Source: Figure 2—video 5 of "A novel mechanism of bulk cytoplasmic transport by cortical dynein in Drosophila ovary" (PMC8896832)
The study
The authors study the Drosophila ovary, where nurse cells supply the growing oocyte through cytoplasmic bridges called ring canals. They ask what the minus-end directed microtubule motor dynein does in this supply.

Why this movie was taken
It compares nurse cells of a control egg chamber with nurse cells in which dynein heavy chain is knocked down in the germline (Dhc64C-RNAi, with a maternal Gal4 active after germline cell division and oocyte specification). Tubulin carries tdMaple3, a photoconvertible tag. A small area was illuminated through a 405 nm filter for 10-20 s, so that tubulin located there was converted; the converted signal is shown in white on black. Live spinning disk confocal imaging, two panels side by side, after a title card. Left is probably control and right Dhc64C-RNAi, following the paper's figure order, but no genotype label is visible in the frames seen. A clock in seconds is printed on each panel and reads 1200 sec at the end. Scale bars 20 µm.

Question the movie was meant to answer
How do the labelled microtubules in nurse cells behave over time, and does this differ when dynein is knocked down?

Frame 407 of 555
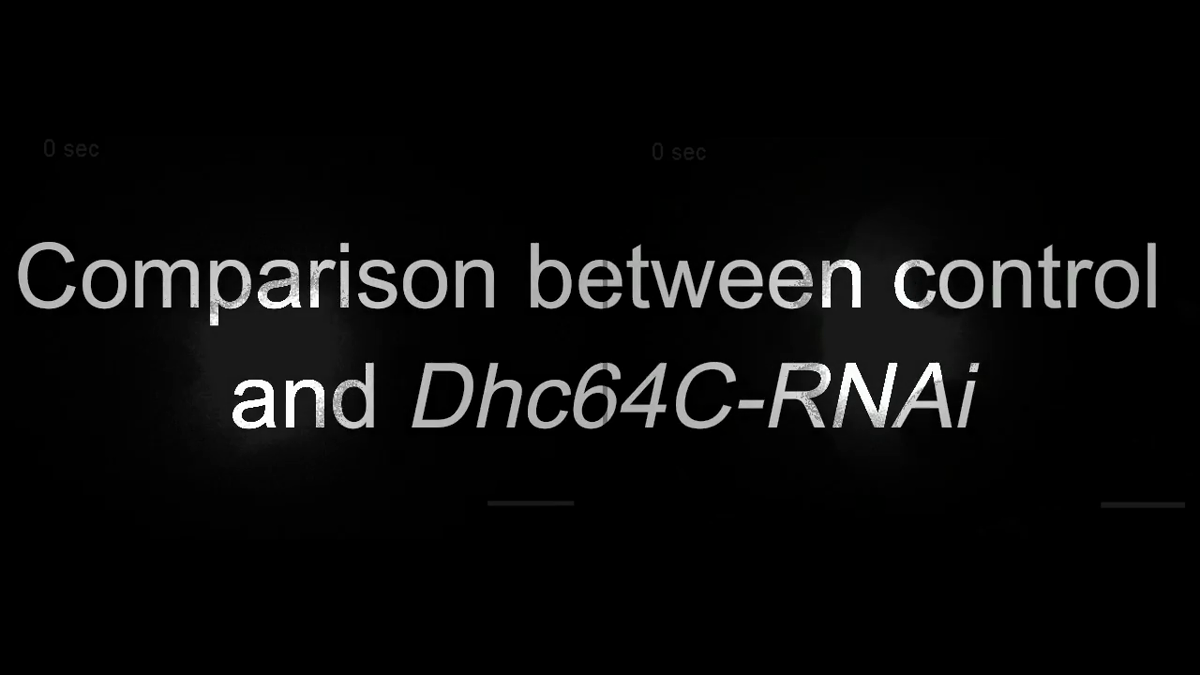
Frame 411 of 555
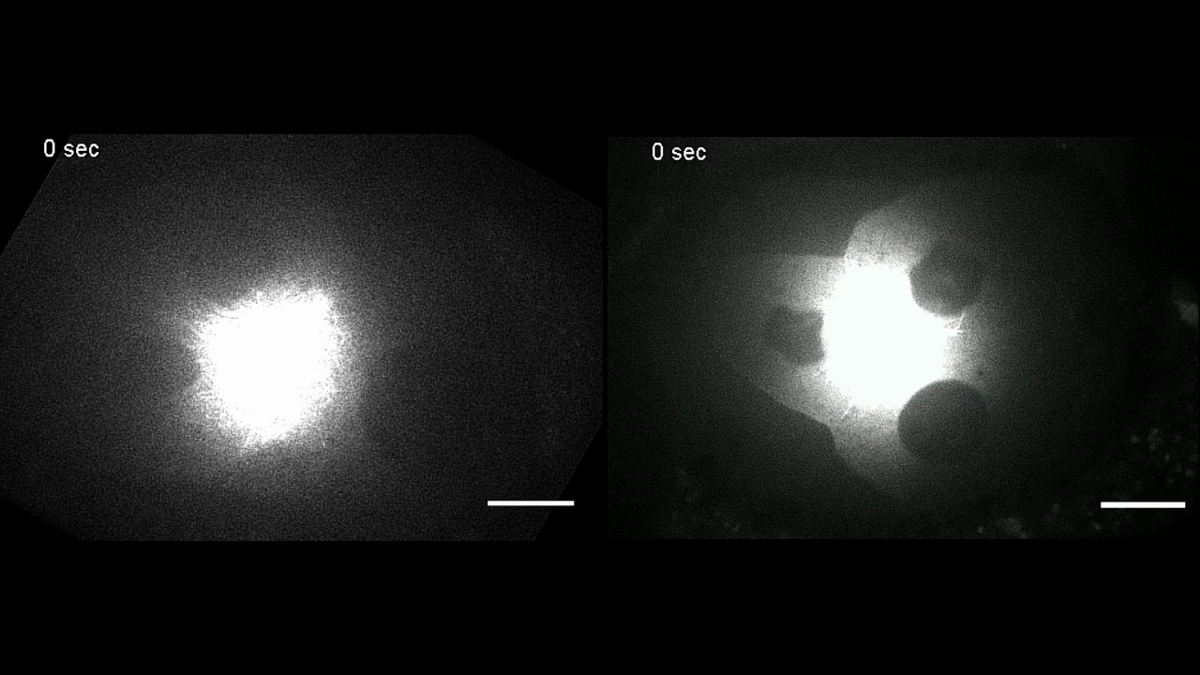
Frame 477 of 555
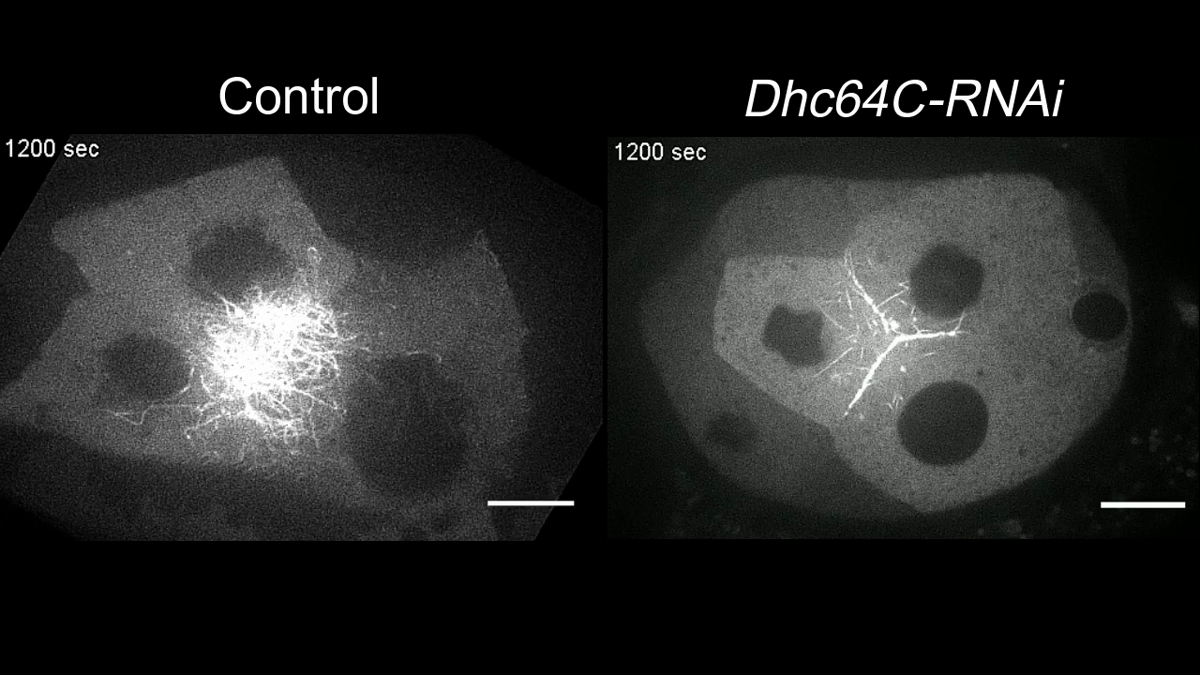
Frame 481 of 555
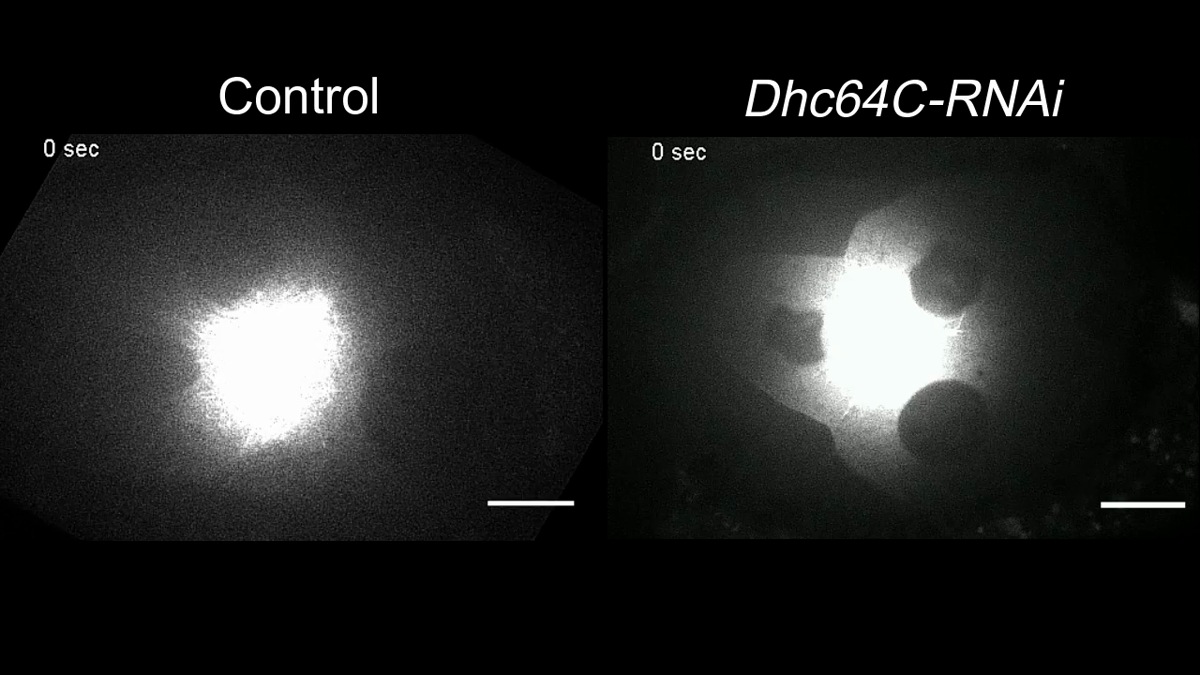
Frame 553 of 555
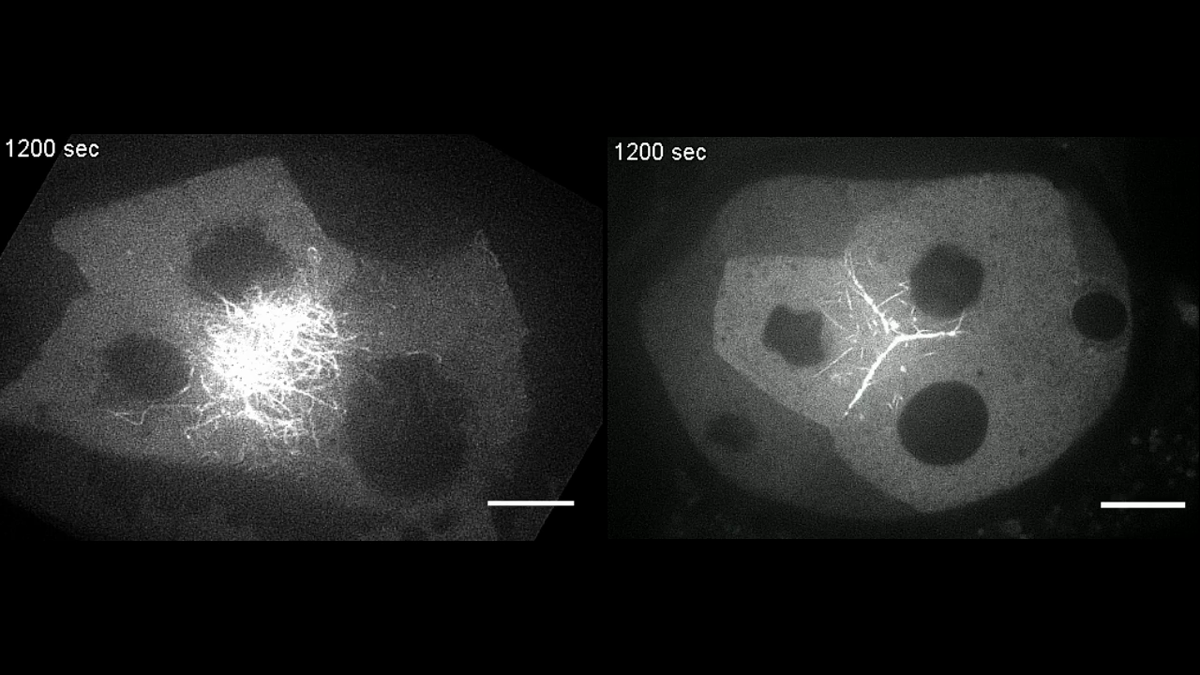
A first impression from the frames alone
Filaments form a file into a dimmer neighbouring cell, possibly through a ring canal or along the nuclear surface. From about 780 sec filaments project from one part of the tangle margin, and by 1080-1200 sec several lie roughly in a row from there along the top of the right nucleus. The haze here is dimmer than around the upper and left nuclei, so this is probably a different cell with restricted exchange. Passage through a ring canal would mean that microtubules themselves, and not only cargo or dimers, move between sister cells. Alternatively the patch already included part of this cell, and dynein on the nuclear envelope guides local filaments. No canal or membrane is resolved at the entry point.

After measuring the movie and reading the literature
Stray labelled filaments beside a dimmer cell's nucleus
In one egg chamber a few labelled microtubules appear late above the nucleus of a dimmer nurse cell, but the marked spot probably already touched that cell, so the movie does not show them crossing a bridge from another cell.

Nurse cells of the fly egg chamber share cytoplasm through ring canals. The source paper shows dynein-dependent microtubule motion within nurse cells and into the oocyte. Do a few filaments over the right nucleus of the control chamber show microtubules passing between sister nurse cells? The decisive tests, a membrane or canal marker and tracking, cannot be run here: no marker or green image exists for this chamber, and it was sampled once a minute.

The filaments are real in this one chamber. Contrast above the nucleus is raised at 6 of 6 times from 900 s, 3 to 13 SD over the 15 earlier ones; a blank region stays flat. The first reader's onset is early: at 780 s there is only a margin projection, although one faint segment was detected at 420 s. The 'file' is one to three segments that cannot be linked between frames. Similar excursions occur in the left cell.

The cell is dimmer and probably separate, but its border is lost in the tangle. Did the patch already include it? The patch's half-height reaches x 349-357, where the border is expected. Haze reaches half its rise in about 108 s, like the one patched knockdown cell measured (115 s), while 2 of 3 dim knockdown neighbours take 270-290 s. The rise at 60 s is at least 17 um broad, against a 6.5 um canal. In Video 1, a dimmer cell with filaments was visibly overlapped by the disc, and Figure 2A' shows the same.

Some measurements go the other way. The third knockdown neighbour was fast, about 95 s. The overlapped cell of Video 1 peaks early and declines slightly, whereas this one rises to the end and keeps a gradient. A canal could do this; so could a slowly dissolving tangle, and the left cell gains as much. Diffusion might broaden a point source within 60 s, and the first image is saturated.

My best reading, about 60% and inferred, is that this cell's own labelled microtubules moved as nurse-cell microtubules usually do. Canal passage remains possible (about 20%); nuclear guidance is untested. Motion within nurse cells and into the oocyte is already in the source paper; passage between nurse cells was not found in what I read, but the most relevant earlier paper was unavailable and the author response images were not opened. Converting strictly inside one cell, with canals marked and faster imaging, would settle it.

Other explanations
1. Whole microtubules passing a nurse cell-nurse cell ring canal: ~20%. For: late appearance, dim cell, continuing rise and gradient, and passage into the oocyte is known. Against: 0 canals seen, 0 crossings trackable, patch reaches the expected border, fast broad haze rise.
2. Filaments entering from another focal plane, or a bright-cell lobe above or below: ~10%. For: the nucleus outline changes from two lobes (180-420 s) to one by 780 s and tissue shifts. Against: sharp filaments at several successive times.
3. New polymer from diffused converted dimers (the authors warn of this for the oocyte): ~7%. Against: contrast 39-47 at 1080-1200 s equals filaments in the bright left cell (40-42) in a dimmer background. More plausible for faint fibres at the right rim (contrast up to ~25).
4. Nuclear-envelope dynein guidance: ~3%. Some filaments follow the nuclear outline, but at 1080 s one points obliquely away, and the nucleus itself confines the space. Untested.
5. Noise or compression: excluded by the blank region.

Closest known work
Nearest, opened: PMC8896832 (source). Same cells, probe and filament motion, including passage through canals into the oocyte. Left as new: only nurse cell-to-nurse cell passage of microtubules, which this movie does not establish.
PMC11385318 (opened, passages): cites Lu et al. 2021 that movement of materials through anterior canals is bidirectional and through posterior canals oocyte-biased; materials, not microtubules.
PMC7612008 (opened by keyword, no match; abstract): suggests dynein-dependent transport of Patronin-stabilised microtubules in the early cyst, a much earlier stage.
PMC8355207 (Lu et al. 2021): not in the open collection, so the most relevant prior paper is unread.
PMC6403103 (abstract only): cytoophidia pass from nurse cells to oocyte through canals; different filament.

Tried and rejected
Tracking filaments: not possible at 60 s sampling. Membrane step at the entry: averaging 780-1200 s and a gradient map resolve the outer and upper edges but none at y 300-345. Late rise as flow between cells: not specific, left and right cells gain alike after 300 s. Haze speed as proof of overlap: rejected as proof, 1 of 3 dim RNAi neighbours is also fast. Ridge counts near the tangle: the filter fires on its margin from 120 s. First contrast script returned no numbers, its successor crashed; rerun in a check. Video 2 seen only as a contact sheet.

